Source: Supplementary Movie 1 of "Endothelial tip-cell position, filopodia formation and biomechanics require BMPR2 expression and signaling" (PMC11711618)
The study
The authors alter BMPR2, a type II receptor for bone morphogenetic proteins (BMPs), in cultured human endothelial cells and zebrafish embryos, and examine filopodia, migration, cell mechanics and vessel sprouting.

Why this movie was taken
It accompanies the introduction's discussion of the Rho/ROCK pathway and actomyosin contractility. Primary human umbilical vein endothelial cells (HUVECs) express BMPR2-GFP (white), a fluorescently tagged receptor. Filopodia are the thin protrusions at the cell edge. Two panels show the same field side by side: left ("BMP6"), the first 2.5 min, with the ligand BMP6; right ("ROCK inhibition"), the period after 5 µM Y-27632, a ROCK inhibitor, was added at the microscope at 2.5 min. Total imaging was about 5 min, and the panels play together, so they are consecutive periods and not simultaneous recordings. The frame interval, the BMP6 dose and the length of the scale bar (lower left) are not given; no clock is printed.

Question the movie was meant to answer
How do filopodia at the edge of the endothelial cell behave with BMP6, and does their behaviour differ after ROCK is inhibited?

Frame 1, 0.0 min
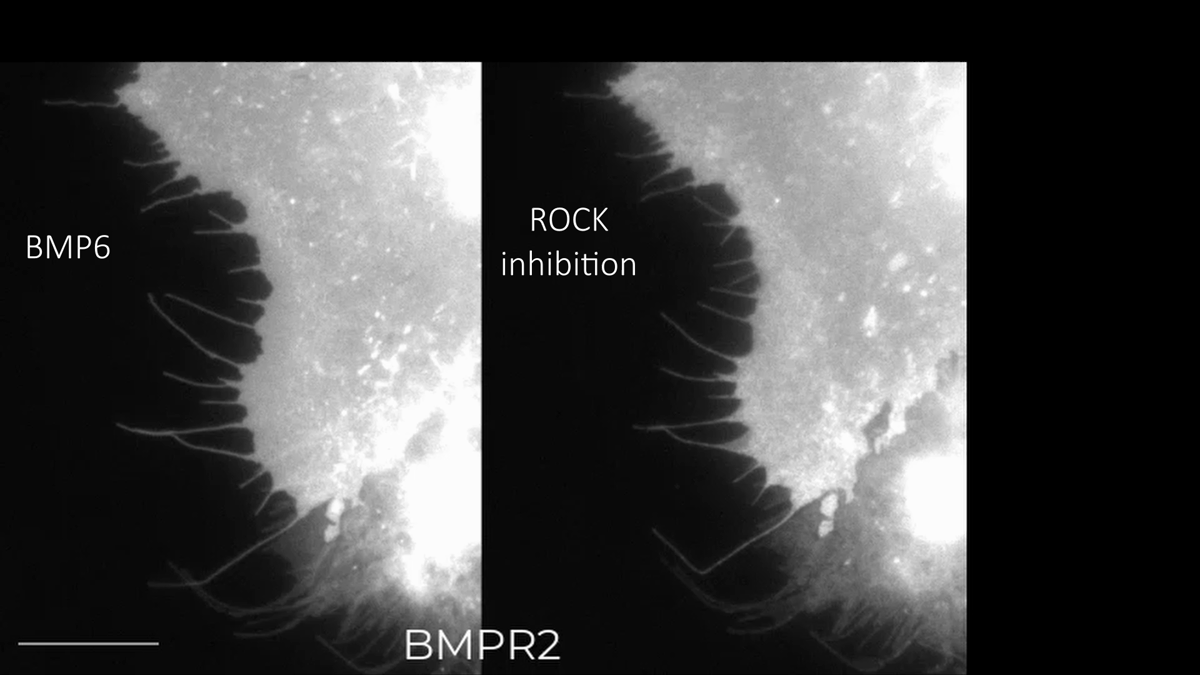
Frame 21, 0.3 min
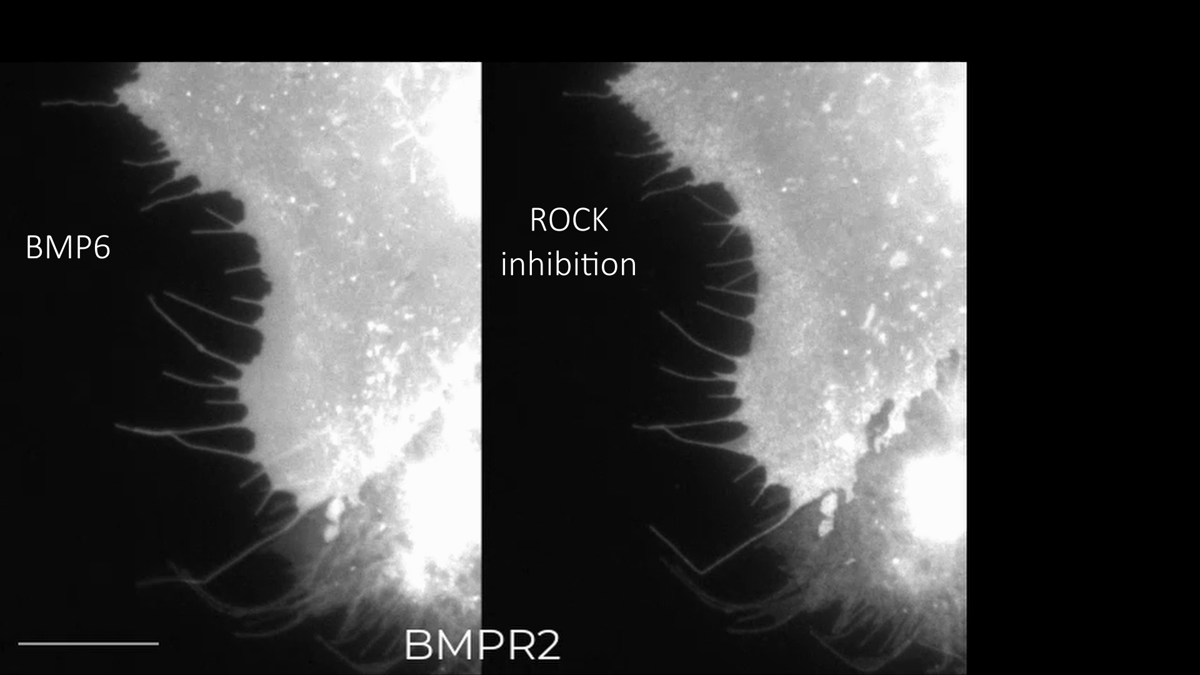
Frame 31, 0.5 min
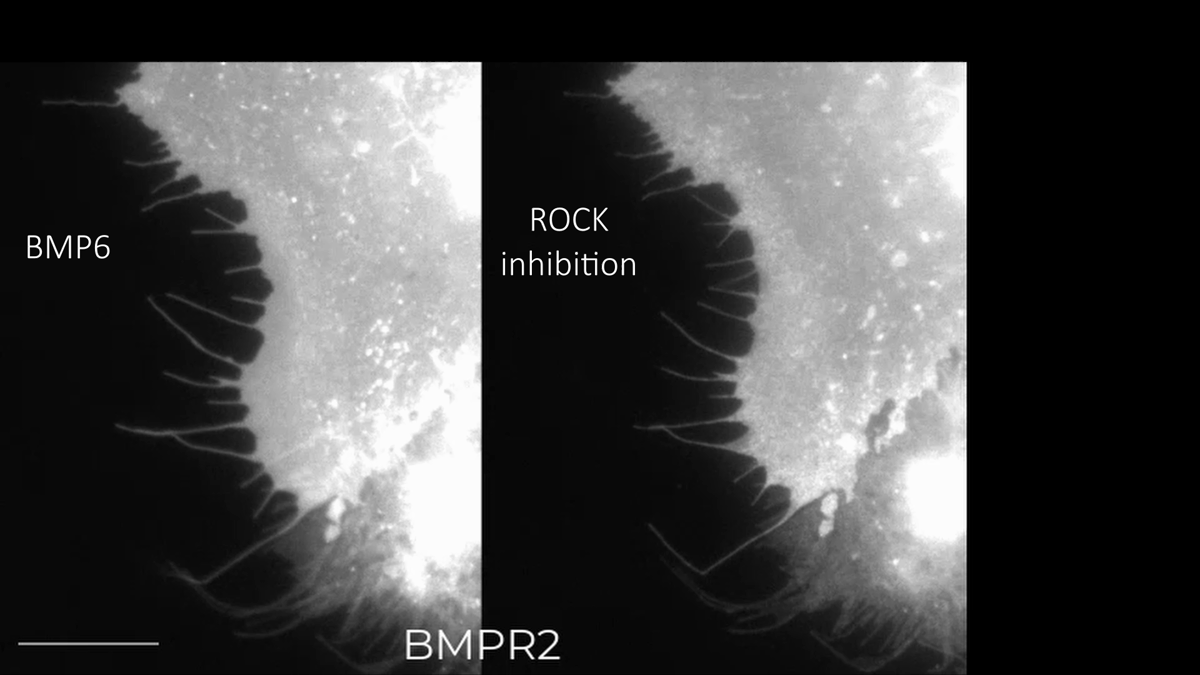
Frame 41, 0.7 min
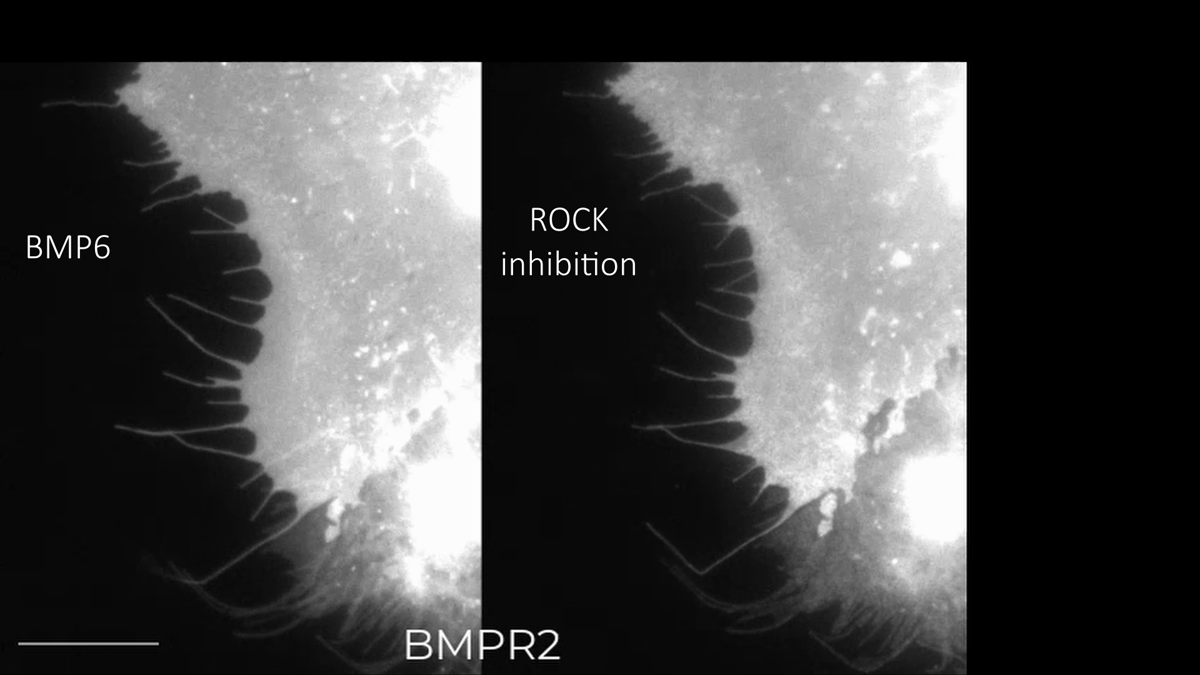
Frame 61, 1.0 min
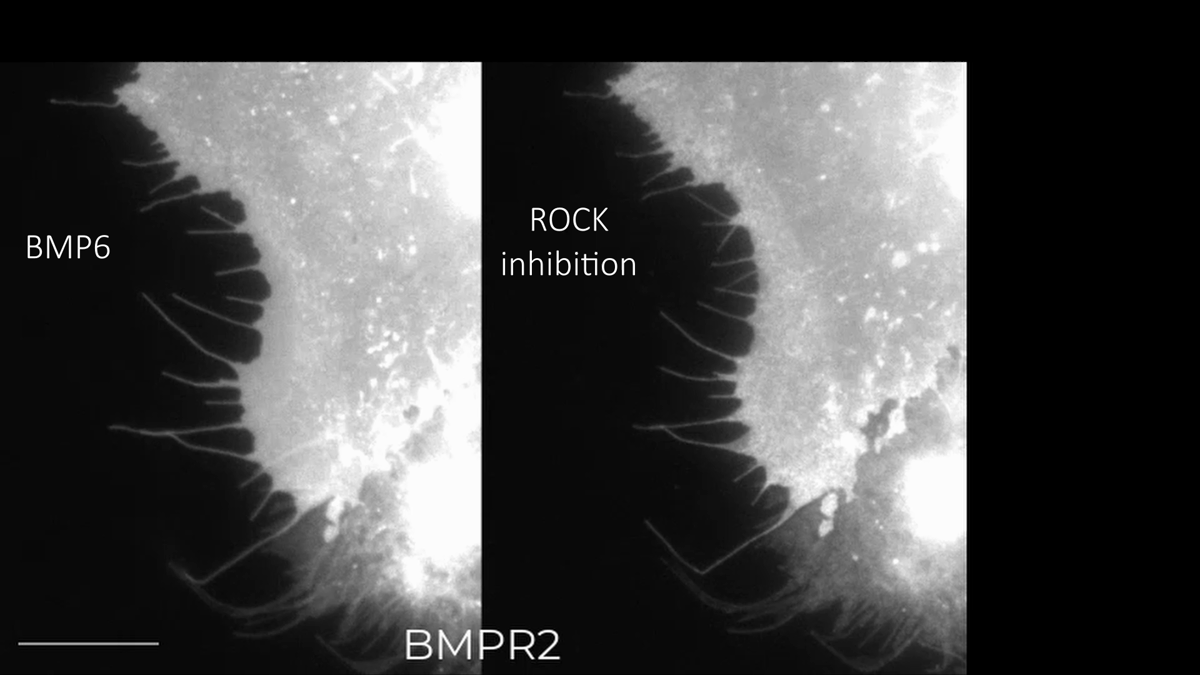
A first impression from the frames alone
The filopodium's length after the join roughly matches the shaft below its earlier fold, as if the folded tip had been lost. Frames: under BMP6 this filopodium lengthens, then its outer quarter folds sharply and stays folded to the end. When the Y-27632 period begins it is straight and about a third shorter. By eye, its tip lies near the place where the fold was, and it then barely changes. Established: bent or twisted actin bundles can break, and cofilin severs strained filaments. Inference: the fold may mark where the bundle failed, so that the distal segment was lost or quickly resorbed. This differs from smooth retraction by retrograde flow. It is also an odd fit with ROCK inhibition, although lower LIM kinase activity would favour cofilin. The event itself is not shown.

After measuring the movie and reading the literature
Folded filopodium later shorter; breakage at fold unproven
In one endothelial cell, a long thin protrusion that bent near its tip ends close to that bend when filming resumes with a ROCK inhibitor, but eight of nine traced protrusions, mostly unbent, are also shorter then, so breakage at the bend is not shown.

The decisive moment is not filmed, and there is no vehicle control, actin marker or adhesion marker, so breakage and retraction cannot be separated directly. What can be checked is the geometry, in one cell.

The first reader's description holds. The panels register on fixed landmarks, and the filopodium's shaft overlays across the join to about half a pixel. Its traced length falls from about 123 to 75 px in one step and then stays still. The new tip lies 2-7 px inside the bend's inner edge and 13-19 px inside its apex.

The step to breakage does not follow. Eight of nine traced filopodia are shorter after the join, six of nine by clearly more than their own frame-to-frame steps; one reads longer, though its trace is contaminated. Most are not folded. Three of the seven other losses, applied to the main filopodium, would also have put its tip in the bend zone. The only other strongly kinked filopodium kept its kink, although its arm roughly halved. A kink is therefore neither needed for shortening nor enough for failure at the kink.

The fold looks like a pivot between a still shaft and a sweeping end. Retraction to such a pivot fits two of three filopodia examined, loosely: both tips stop 6-20 px inside the mobile boundary, and the third kept half of its swinging arm. Adhesion is inferred. Cell texture changes more across the join than between adjacent images, so I infer an unfilmed interval, though focus or display could contribute.

Some evidence speaks against plain retraction. The folded arm was stable for about 40 s before the join. Two faint dots remain on its former tracks; one was absent before the fold, and the other site was covered by the filopodium, so it cannot be tested. They do not measurably follow stage jitter, and a third new dot lies away from any lost arm, so they may be debris.

The movie description already reports stalling and partial retraction of some filopodia; the fold was not found in the text passages, Figs 1, 2 and 4, or supplement and review text searched. The nearest known result is kinking and breaking of growth-cone filopodia (PMC9068697). Y-27632 is known to slow filopodia and weaken attachment (PMC6689027), and retraction can leave membrane behind (PMC6750930). The other movies opened cannot test this. I put ordinary retraction at about 70%, failure at the fold at about 15%, and leave the drug's role unresolved.

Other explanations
1. Bundle failed at the fold and the distal arm was lost (first reader), about 15%. FOR, 1 of 2 kinked filopodia: tip 2-7 px from the bend's inner edge; two faint dots on the former tracks. AGAINST: 8 of 9 shortened, most of them unfolded; 3 of 7 other losses would have given the same coincidence; the other kink survived; folded arm stable for about 40 s; no rod-like fragment seen.
2. Drug acting through cofilin, under 5% (a version of 1). No actin or cofilin signal. In growth cones kink collapse is described as driven by myosin II (PMC9068697), which ROCK inhibition should oppose. Lower LIM kinase activity favouring cofilin is established knowledge.
3. Tip out of focus or out of plane, about 5-8%. FOR: possible focus change at the join. AGAINST: later tips are sharp and the 16-image mean shows no faint continuation.
4. Misregistration or a different filopodium, under 2%: shaft overlays to 0.4-0.6 px.
5. Panels in reverse order or unrelated, under 3%: the shafts match and the movie description states the order, but texture similarity did not settle it.

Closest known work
NEAREST: PMC9068697 (opened at passages), Hylton 2022. Growth-cone filopodia bend where cofilin-rich meets fascin-rich bundle; bundles kink, break and collapse. Same: bend, then possible failure at it. Differs: neurons, near the filopodium base, described as myosin II driven, filmed continuously. Left as new here: one endothelial BMPR2-GFP example whose decisive moment is not filmed.
PMC6689027 (opened at passages): Y-27632 or myosin IIA loss slows growth and retraction of substrate filopodia, and filopodia detach from beads soon after the drug. Same: stalling, weaker adhesion. Differs: HeLa, 30 µM, no folds in the passages read.
PMC6750930 (opened at passages): macrophage filopodia leave membrane fragments on the substrate. Same: possible residue. Differs: about 30 nm particles, macrophages.
PMC8960877 (opened at passages): filopodia twist, sweep and buckle across cell types; a known basis for the swinging and bending.
PMC10949937 (search abstract only): fascin bundling slows filament disassembly by cofilin, severing at cluster boundaries unaffected.
Not opened, seen in a reference list: Romero 2012, filopodium retraction controlled by tip adhesion.

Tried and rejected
Rigid cell-body correlation to test panel order was uninformative (0.01-0.13 across the join); locally registered tiles show a discontinuity but not the order. Automatic tracing of the lower kinked filopodium failed; it was judged from a montage. One branched-filopodium trace (frame 111) failed and was dropped; the y 295 filopodium, the one that read longer, was left out of a check because its trace merges with a neighbour, and is counted here as 1 of 9 against. Two dots were tested for moving with stage jitter and did not (r -0.09 to 0.20), whereas a brighter new dot at (184,494), away from any lost arm, gave 0.64: specimen origin of the two dots is not secured, and debris can appear at the join. The dots were found by looking after the fact. One right-panel crop was misplaced, redone in a check. Mobility profiles for the remaining filopodia were not run.

